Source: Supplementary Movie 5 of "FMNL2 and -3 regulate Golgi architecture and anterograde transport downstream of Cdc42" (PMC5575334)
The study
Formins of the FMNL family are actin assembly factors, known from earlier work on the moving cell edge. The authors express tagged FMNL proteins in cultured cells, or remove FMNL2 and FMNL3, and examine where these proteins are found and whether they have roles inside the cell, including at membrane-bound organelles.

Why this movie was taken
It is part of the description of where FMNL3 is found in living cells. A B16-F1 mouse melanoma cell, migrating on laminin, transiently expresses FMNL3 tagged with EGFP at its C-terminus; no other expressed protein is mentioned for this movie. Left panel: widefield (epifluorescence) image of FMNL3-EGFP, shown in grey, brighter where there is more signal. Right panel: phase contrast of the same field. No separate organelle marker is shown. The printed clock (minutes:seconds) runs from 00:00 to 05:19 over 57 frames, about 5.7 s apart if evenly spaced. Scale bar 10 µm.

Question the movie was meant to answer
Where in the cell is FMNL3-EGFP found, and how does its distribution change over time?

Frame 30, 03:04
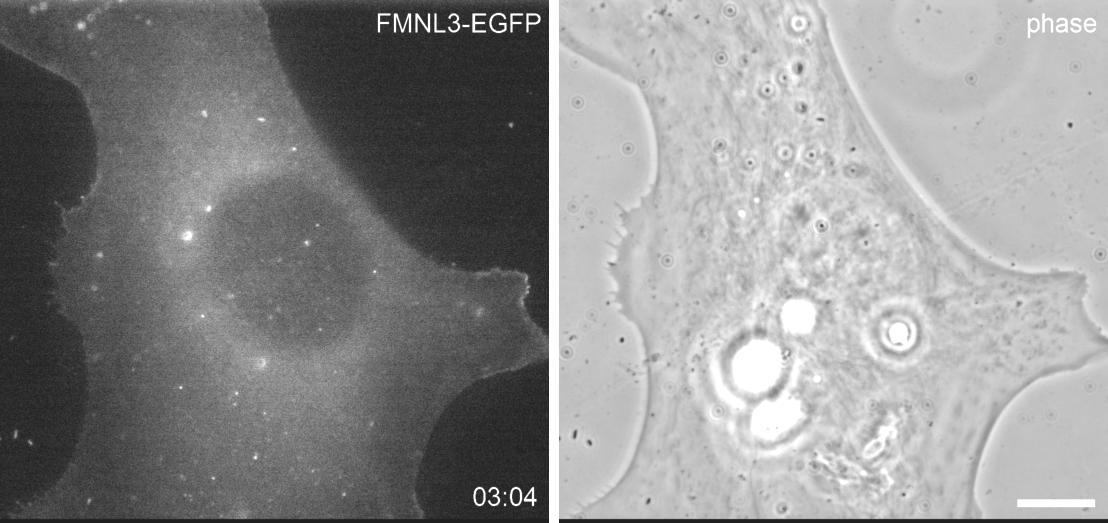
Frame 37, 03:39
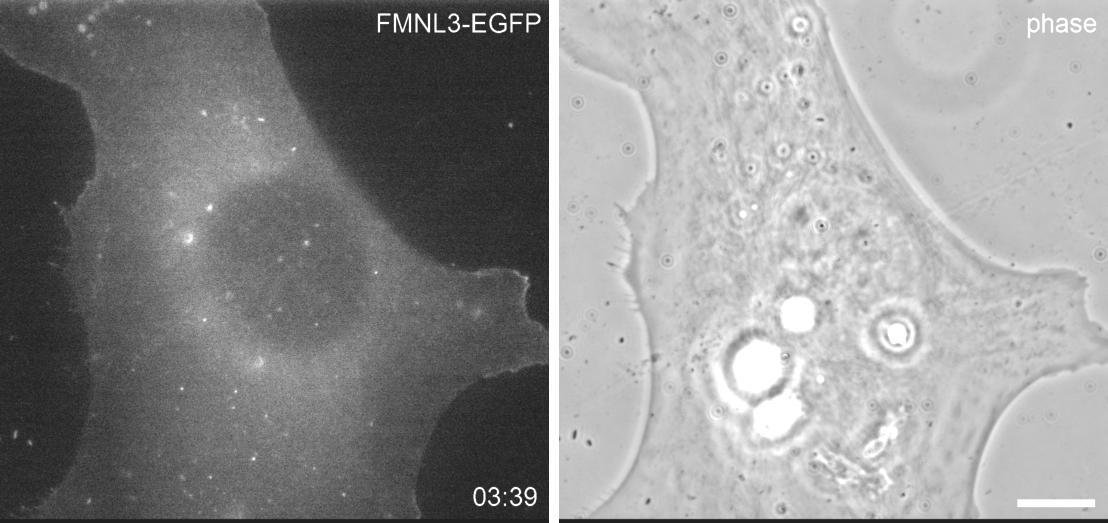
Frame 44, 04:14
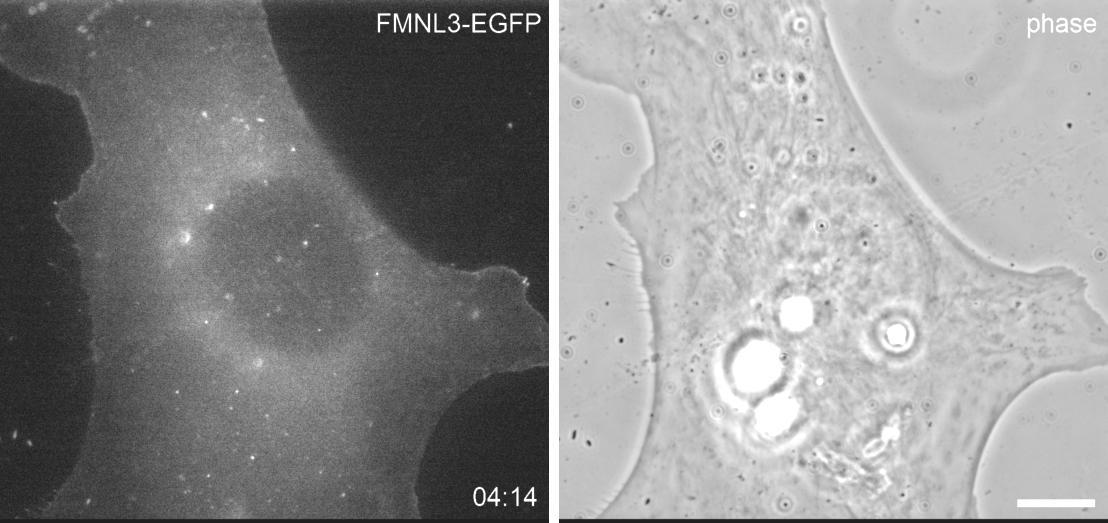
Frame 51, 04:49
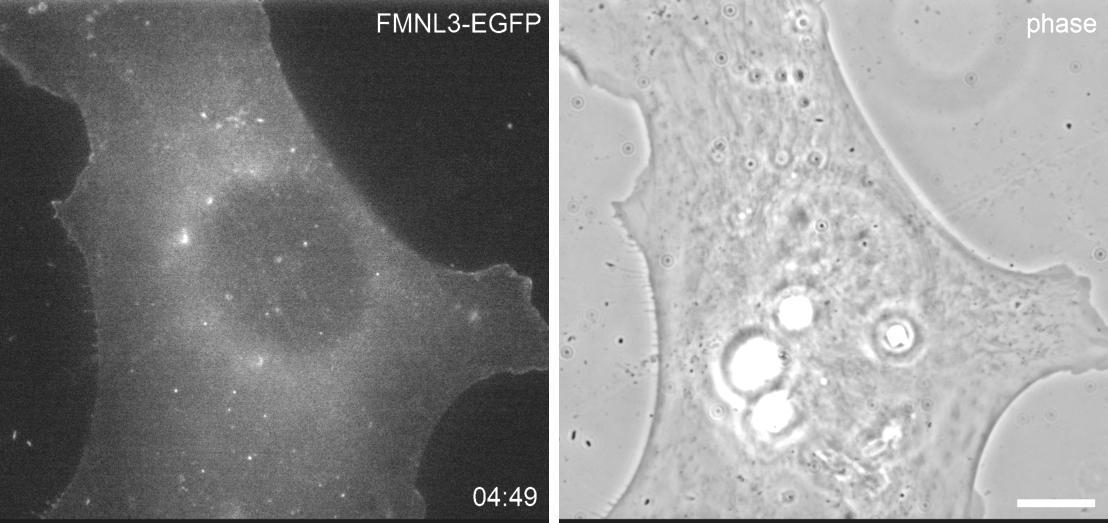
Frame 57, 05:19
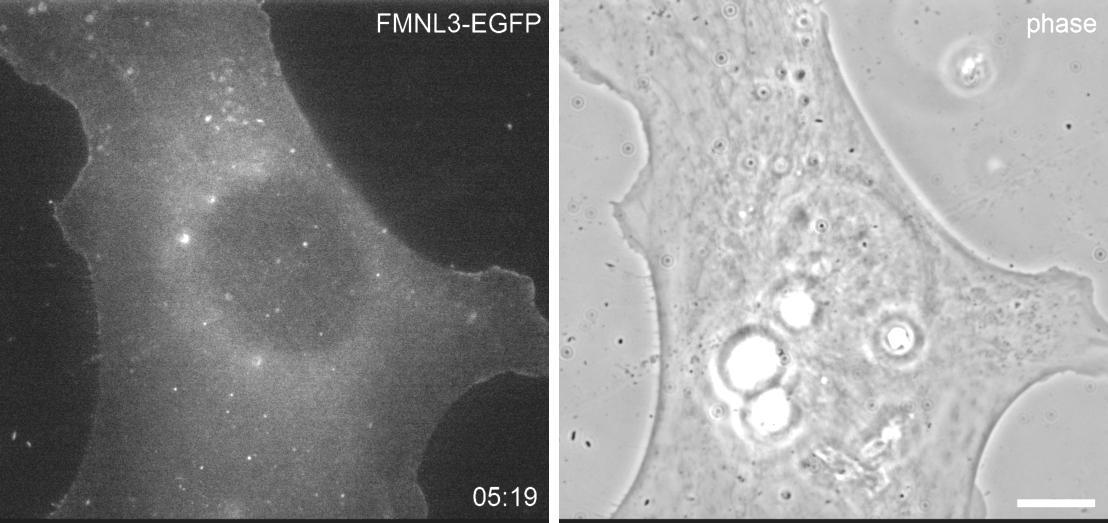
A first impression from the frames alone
FMNL3 appears first on one membrane cluster, then on puncta progressively farther from the nucleus. Seen: no clear group is present at 03:04. Faint puncta appear at 03:09-03:19, strengthen into a patch by 04:49, and from about 05:04 round puncta appear several micrometres farther outward, close to phase-visible granules. The oval flanking spot stays similar in brightness. Inference: a local spread of recruitment from one resident compartment to the next, for example with active Cdc42, or outward dispersal of vesicles. The ordered outward sequence is the unusual part. A tilt of the focal plane could produce the same order.

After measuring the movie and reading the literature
Formin spots gather locally, without an outward wave
In one melanoma cell the actin-building protein FMNL3 newly gathers on a small patch near the nucleus and later on other spots, but the spots neither move outward as a group nor switch on in a clear outward order.

FMNL3 is a formin that Cdc42 can bring to membranes. The question was whether, in this B16-F1 cell, it appears first on one compartment and then progressively farther out. The decisive tests, z-stacks with a membrane marker and a Cdc42 sensor, cannot be run on this movie.

The ordered sequence does not hold. Faint outer spots exist at frames 23-27, before the patch. The patch's first punctum forms on its outer side and moves inward about 0.8 µm. Onset does not correlate with distance for 69 candidates (rho -0.12, p 0.31), nor significantly for 18 in the sector (rho 0.38, p 0.12). That list includes false positives and moving vesicles, so a weak sector trend stays possible. The puncta are no closer to phase granules than shifted controls (p 0.30). The steady oval spot used as a reference drifts with debris on bare glass and matches a dark phase rod; it is dirt, not an FMNL3 compartment.

The local event is real, in one cell. A patch about 8 µm above the nucleus has almost no spot signal until frame 31, then grows more than tenfold. Summed light rises too, from 1.22-1.24 to 1.42 times the cell reference. Equally sharp earlier frames lack the patch, its signal does not follow focus, and 9 of 9 glass-bound particles keep 87-100% of their brightness. The same test does detect focus effects over the nucleus and right periphery.

Round puncta appear farther out mostly after frame 50. Their behaviour is mixed: of 18 followed, 5 are stationary, 8 shift inward and 3 outward. Two bright ones rise within one pixel. Wide-aperture light rises with the core in 3 of 4 spots tested; the fourth looks like a spot coming into focus. Outward dispersal is therefore unlikely.

The best explanation, about even odds, is loading of FMNL3 onto membranes already in place. Arrival of FMNL3-carrying vesicles, inward or from another height, is a serious rival at about one third. Cdc42 involvement and organelle identity are untested here.

The paper already states that FMNL3 accumulates on dynamic vesicles; Figs 1, S2 and S5 show related still images. No onset timing was found. Known FMNL1 waves concern the mast-cell membrane or mitochondria, and FMNL3 knockdown did not affect the latter. Neither of two FMNL2 movies shows the sequence; in one, spots step up with a focus or exposure change. What is left as new is one cluster's timing in one cell.

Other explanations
1. FMNL3-carrying vesicles arrive and gather, moving inward or vertically into the focal depth: about 35%. For: 8 of 18 spots move inward, the first cluster spot moves inward, 1 of 4 flux traces. Against: two bright spots rise within 1 px; 3 of 4 flux traces rise.
2. Fresh endocytic/pinocytic vesicles as a specific source, as FMNL2 shows after ruffle folding in MOESM13: part of rival 1, not separable. For: right cell edge gains puncta from about f49. Against: no ruffle seen over the cluster.
3. Focus change or stage tilt: about 5%. Refocusing at f7, f15 and f23 gives equally good focus without the cluster; cluster signal does not follow focus in f1-30 (rho=0.04) while nuclear-area and right-periphery signals do (0.58-0.59), so the test can detect the artefact; debris over the field is constant.
4. Outward dispersal from the cluster: about 3%. Only 3 of 18 spots move outward, and two of those lie within the cluster.
5. Spreading recruitment wave: about 6%. For: cluster then outer timing, sector rho 0.38-0.40 (p 0.10-0.12). Against: earlier outer spots, inward first spot, no significant order.

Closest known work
PMC5575334 (source; passages opened) is the nearest: FMNL3 on dynamic vesicles and Cdc42-driven recruitment, same protein and cell. Left as new: only the timing of one newly forming cluster in one cell.
PMC11378572 (opened, passages): abstract says FMNL1 and active Cdc42 form waves on the mast-cell plasma membrane; different protein and place.
PMC11076292 (opened, passages): interphase actin wave across mitochondria needs FMNL1; FMNL2 or FMNL3 siRNA had no effect, so it does not support a FMNL3 organelle wave.
PMC5056443 (abstract opening only): actin cycles through mitochondrial subpopulations.
PMC10037683 (abstract opening only): FMNL2 polymerizes actin at ANGPTL4 vesicles.
Source ref. 41 on FMNL3 endocytic puncta was not found and not opened.

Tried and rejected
Focus drift or tilt as the cause of the cluster; bleaching or display change (means stable over f24-57); outward motion; phase-granule colocalisation (p=0.30); oval flanking spot as a steady FMNL3 compartment (debris); repetition in FMNL2 movies. My first reading that outer spots generally brighten in place was narrowed: only 5 of 18 do. A first call failed on an import.

